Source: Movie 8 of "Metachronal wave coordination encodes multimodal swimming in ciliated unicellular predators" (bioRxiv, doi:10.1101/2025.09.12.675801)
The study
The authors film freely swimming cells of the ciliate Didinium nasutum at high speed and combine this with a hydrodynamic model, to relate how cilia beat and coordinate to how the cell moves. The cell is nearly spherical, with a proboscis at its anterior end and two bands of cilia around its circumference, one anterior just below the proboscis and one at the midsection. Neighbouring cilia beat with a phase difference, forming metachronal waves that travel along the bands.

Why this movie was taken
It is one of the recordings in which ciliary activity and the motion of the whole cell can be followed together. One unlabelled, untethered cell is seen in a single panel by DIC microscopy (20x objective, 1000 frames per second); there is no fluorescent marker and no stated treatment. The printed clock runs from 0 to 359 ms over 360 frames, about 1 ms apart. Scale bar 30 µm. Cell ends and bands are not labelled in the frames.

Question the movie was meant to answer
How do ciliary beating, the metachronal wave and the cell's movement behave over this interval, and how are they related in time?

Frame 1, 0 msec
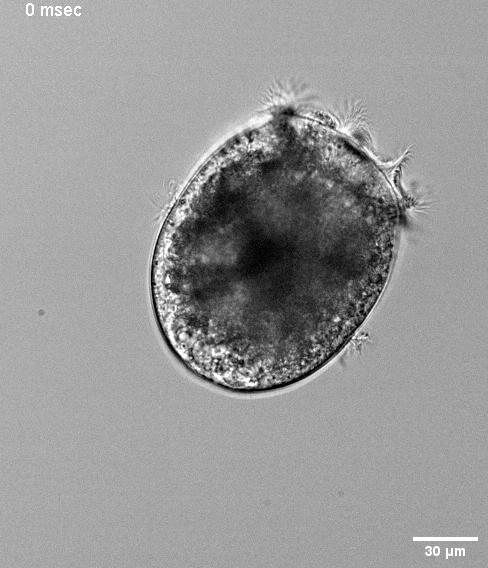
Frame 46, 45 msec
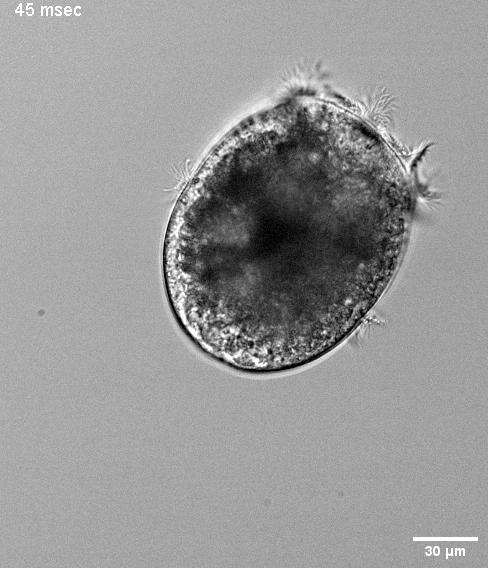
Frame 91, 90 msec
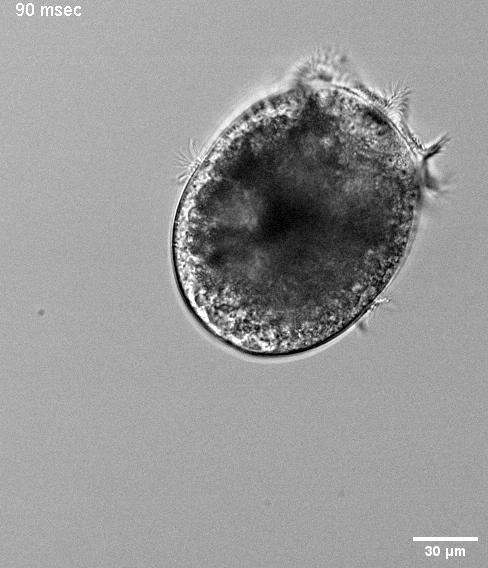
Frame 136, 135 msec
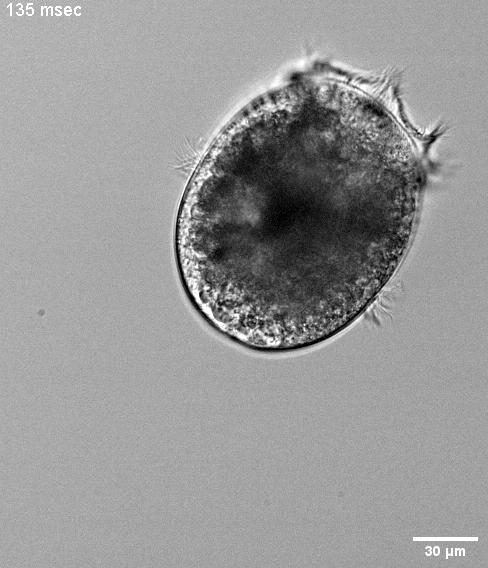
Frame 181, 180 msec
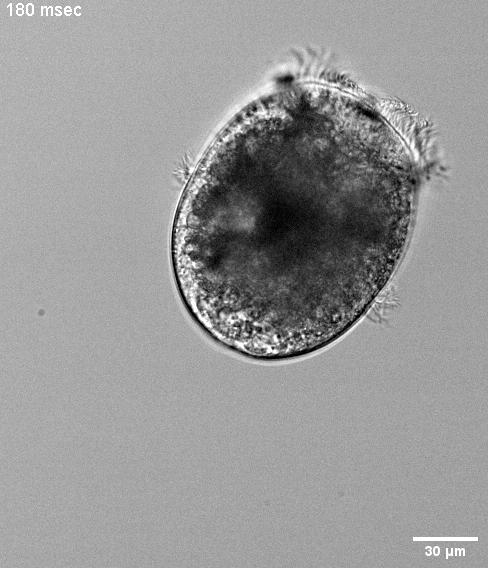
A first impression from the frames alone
Backward swimming is about three times faster than forward swimming, although the beat is only about 1.3-1.4 times faster. Seen, from the notes' measurements: forward speed is about 230 then 185 µm/s with a beat near 25 Hz; backward speed averages 700-800 µm/s at about 34-36 Hz. Established: at low Reynolds number, speed scales linearly with frequency if stroke shape stays fixed. Inference: frequency explains only about half of the difference on a ratio scale, so stroke amplitude, aim, power/recovery asymmetry or the number of engaged cilia must differ. Alternatively, the early forward state was already partly inhibited and is a poor baseline, since its speed was falling from the start.

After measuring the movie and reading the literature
Slow forward swim before fast reversal: misleading baseline
In one filmed reversal (1 of 1), a cell backed up three to four times faster than it had been moving forward with a beat about 1.3 times faster, but the forward stretch was already slowing down, and other forward-swimming cells in the same study go faster than this one does in reverse.

A Didinium cell swims forward, stops, and backs away. The first reader noted that it backs away about three times faster than it advanced, with a beat only 1.3-1.4 times faster, and suggested that stroke or number of working cilia must differ, or that the forward baseline was poor.

The measurement stands for this one event in one cell. Outline and interior texture tracked separately agree: 198 µm/s forward over the first 100 ms, 734 µm/s backward after 260 ms, ratio 3.7, or 3.0 against the first 40 ms. The anterior band beats at about 26 Hz forward and 32-36 Hz backward; the medial band changes more, up to about 1.7-fold. Foreshortening is not the reason, since projected aspect ratio and area hardly change.

The headline, however, does not establish two gaits. The forward run is never steady: it slows from about 280 µm/s to zero near 130 ms. The authors report six forward swimmers at 1.3 mm/s with a 35.5 Hz anterior beat, and Movie 3 measures 1.21 mm/s. Steady forward swimming in those cells exceeds this cell's reverse at a similar frequency, close to the condition named as refuting. Their speed trace through another cell's reversal runs from about 0.67 to 0.85, only 1.3-fold.

The same mismatch also occurs within the reverse run. While frequency stays at 32-36 Hz, distance per beat climbs from 9 to 23 µm (overlapping windows of about two beats). Direction and frequency are nearly held, yet thrust per beat more than doubles. The two edges of the medial band restart at different times: at 180-220 ms the right edge is almost still while the left is already sweeping. The authors describe waves that re-form progressively. Gradual recruitment is thus the likeliest cause of the backward ramp, but it was not tested: most of each band is hidden, and regional activity did not rise with speed.

Several results cut the other way. Visible cilia beat posteriorly throughout the slow forward stretch, so its low thrust is unexplained. Tips sweep about 1.4-1.6 times faster in reverse than mid-forward, near the frequency ratio, though on the left the earliest forward sweep was just as fast. A modest stroke difference between gaits therefore remains possible, as does a nearby surface.

In Paramecium it is already stated that speed does not simply follow beat frequency, because coordination is disrupted when cilia reorient, and free Paramecium is not faster backward. I found no per-beat comparison in the parts of the source paper that I read. This is one new example of a known principle, with a misleading baseline. A decisive test needs several reversals preceded by steady forward swimming, with whole bands visible.

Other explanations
(1) Backward is an intrinsically stronger gait (amplitude, aim or power/recovery asymmetry). For: tip sweeps are about 1.4-1.6 times faster than in the mid-forward stretch. Against: that is close to the frequency ratio; on the left the first 40 ms (0.68 µm/ms) already matches or exceeds the backward sweep; on the left in-plane recovery is more visible backward (16-26% of energy); steady forward cells reach 1.2-1.3 mm/s; the authors' other cell goes only from about 0.67 to 0.85. In-plane sweep at two edges is only a partial test. About 15%. (2) Out-of-plane forward swimming. Against: a 3.7-fold foreshortening needs about 74 degrees of tilt, which would take aspect ratio from 1.3 to near 1.04 (my arithmetic); it stays 1.29-1.32. About 3%. Slight z drift is possible late, where the rim thickens. (3) Tracking, scale or splice artefact. Against: two trackers agree, no duplicates, fixed dust. Below 2%. (4) A nearby surface, or an unusually large cell, slows forward swimming. No proboscis is obvious in view. Size alone cannot favour one direction; wall distance is unknown. About 10% as contributor.

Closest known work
Nearest: PMC8208649 (opened in passages), Paramecium review. Cilia reverse at the minimum beat frequency; raised calcium or depolarisation raises frequency; swimming velocity does not exactly follow this because coordination is disrupted when cilia reorient. Same principle. What is left as new: the species and numbers for distance per beat through a single free-swimming reversal, in one event. PMC9946239 (opened in passages): free Paramecium median 472 µm/s forward, 370 µm/s backward, so not faster backward. PMC4588038 (opened in passages): calcium reversal; no speed-per-beat comparison in those passages. PMC3867405 (not opened; title and opening only): snail larva speed does not correlate with beat frequency. Six searches showed no Didinium backward-speed study.

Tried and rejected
First segmentation failed, rebuilt. First correlation script failed on a library argument, rewritten with a sign test. Frame-difference energy by region hardly changed, even during the arrest (left medial 5.0-5.9 throughout), so it neither detects stopped cilia nor supports recruitment. Movie 3 beat frequency by pooled autocorrelation failed because body-edge motion dominated, so the 35.5 Hz figure for forward cells is the authors', not mine. Movie 1 reversal speeds too coarse. Last frame strip viewed but not quantified.

